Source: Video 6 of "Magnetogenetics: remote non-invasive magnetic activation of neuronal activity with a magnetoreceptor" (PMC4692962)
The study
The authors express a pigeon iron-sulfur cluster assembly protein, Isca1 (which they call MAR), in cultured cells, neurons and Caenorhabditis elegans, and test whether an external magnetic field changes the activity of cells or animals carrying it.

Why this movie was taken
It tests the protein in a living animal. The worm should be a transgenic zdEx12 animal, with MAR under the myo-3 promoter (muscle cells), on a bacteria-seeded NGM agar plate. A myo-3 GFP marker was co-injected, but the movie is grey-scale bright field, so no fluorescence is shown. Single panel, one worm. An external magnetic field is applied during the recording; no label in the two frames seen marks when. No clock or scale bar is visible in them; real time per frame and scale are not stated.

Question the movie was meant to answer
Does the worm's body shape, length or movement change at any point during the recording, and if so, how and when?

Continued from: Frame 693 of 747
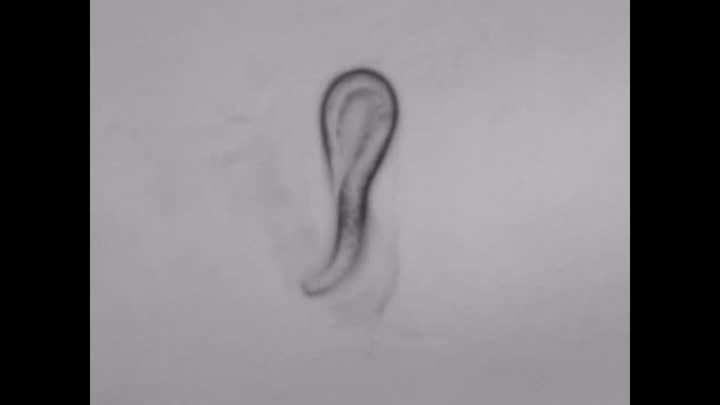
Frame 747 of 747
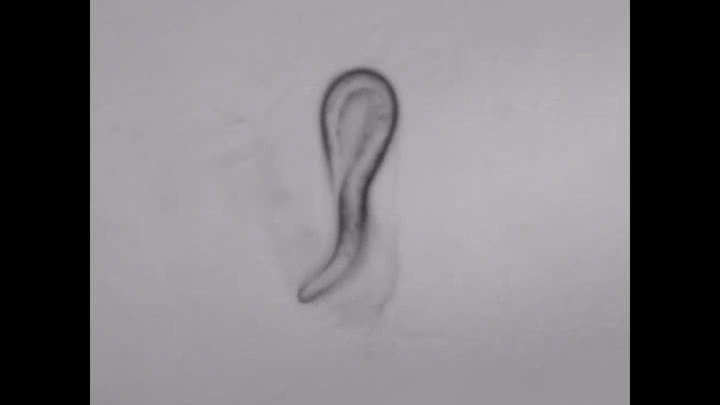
The worm slowly opens its hooked tip as the movie ends, most of it by about frame 729, while the main fold and the limbs' crossing hold. Muscle on the hook's inner side is probably relaxing, so internal pressure and elastic cuticle straighten the end. The folded animal regains only about 3% of its reach, partly because the limb remains curved, so full recovery from the third withdrawal isn't seen. The dark mid-limb band persists as the limb extends, further favouring overlap with the hidden limb over the tissue compression I proposed.

"Field ON" does not reappear. Across the recording, the worm never uncoils or crawls away, and no marked onset brings prompt body-wide shortening. The strongest pattern is a three-step sequence, made three times: the hidden limb draws in, the loop broadens, and the free limb withdraws. It repeats about every 260 frames, with its steps at constant spacing, while its timing against the label drifts. That is best explained by the defecation motor program, paced by the intestine, although the hidden tail means expulsion cannot be confirmed. Nothing here requires MAR in muscle to have acted.

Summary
Body-wall muscle bends a crawling worm by shortening on one side against internal pressure and an elastic cuticle, under motor-neuron control; shortening on all sides should shorten the body. Here the worm keeps one hairpin fold from frame 1 to 747. "Field ON" is visible for three equal periods of about 50 frames, starting at 51, 327 and 591. No onset brings prompt shortening. Instead the worm makes the same three-step sequence three times. First the hidden limb, probably the tail side, draws in (from about 97–99, 359–361 and 621–623). Then the loop broadens on that side (about 111–119, 371–379 and 633–641). Finally the free limb, probably the head, pulls back by about a tenth of the folded animal's reach (from about 119, 381 and 641). The sequence recurs every 260–262 frames, while the label onsets are 276 and 264 frames apart. It most resembles the defecation motor program, in which posterior and then anterior body muscles contract on an intestinal clock. Between these events the tip hooks (145–167), reverses (282–314), and hooks again before the third label (570–585) and after it (678–686), so one-sided bending occurs without the label. The worm never uncoils or crawls away.

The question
Yes, shape and movement change. The clearest change is the repeated tail-first sequence ending in a quick withdrawal of the free limb; the rest is bending and straightening of the tip. Whether the body's true length changes is unclear, because the limbs overlap and the tip seems to lift. No body-wide contraction appears when the label comes on (49–51, 325–327, 589–591). The withdrawals come about 20, 5 and 0–2 frames after the label disappears, and the hidden limb starts about 46, 32 and 31 frames after it appears. Neither delay is constant, whereas the steps keep a constant spacing of 20–22 frames within each cycle. The movie therefore gives no good evidence that the field, or MAR in muscle, causes the movement. One worm, three pulses and no worm lacking MAR cannot exclude a small effect or a shift in the rhythm.

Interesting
First, the contractions look like defecation. In other worms the cycle lasts about 45 s [PMC9120479] to 60 s [PMC4657007], and the anterior contraction peaks about 2.5 s after the posterior one [PMC9120479]. Here the corresponding delay is about 8% of the cycle, close to that ratio whatever the unknown frame rate. Confidence is moderate, because the tail and any expulsion are hidden, and the head stays drawn in rather long. Filming uncoiled worms with an intestinal calcium reporter, and mutants that lack the anterior contraction, would test it.

Second, the pulses were given at nearly the worm's own interval, so a regular body rhythm would keep falling near the label. I am fairly confident of the timing, less so of its cause. Pulses at random times, with sham coils and worms lacking MAR, would separate the two. Caution is reasonable: another group found no calcium response to magnetic stimulation in cells or neurons carrying this protein alone [PMC5352684].

Third, the fold persists while the free end bends repeatedly. The worm may be in partial quiescence, held by the water film, or have weak mid-body muscle, perhaps from the transgene. I am confident of the difference, but not its cause. A touch test, swimming in liquid, and siblings without the transgene would help.

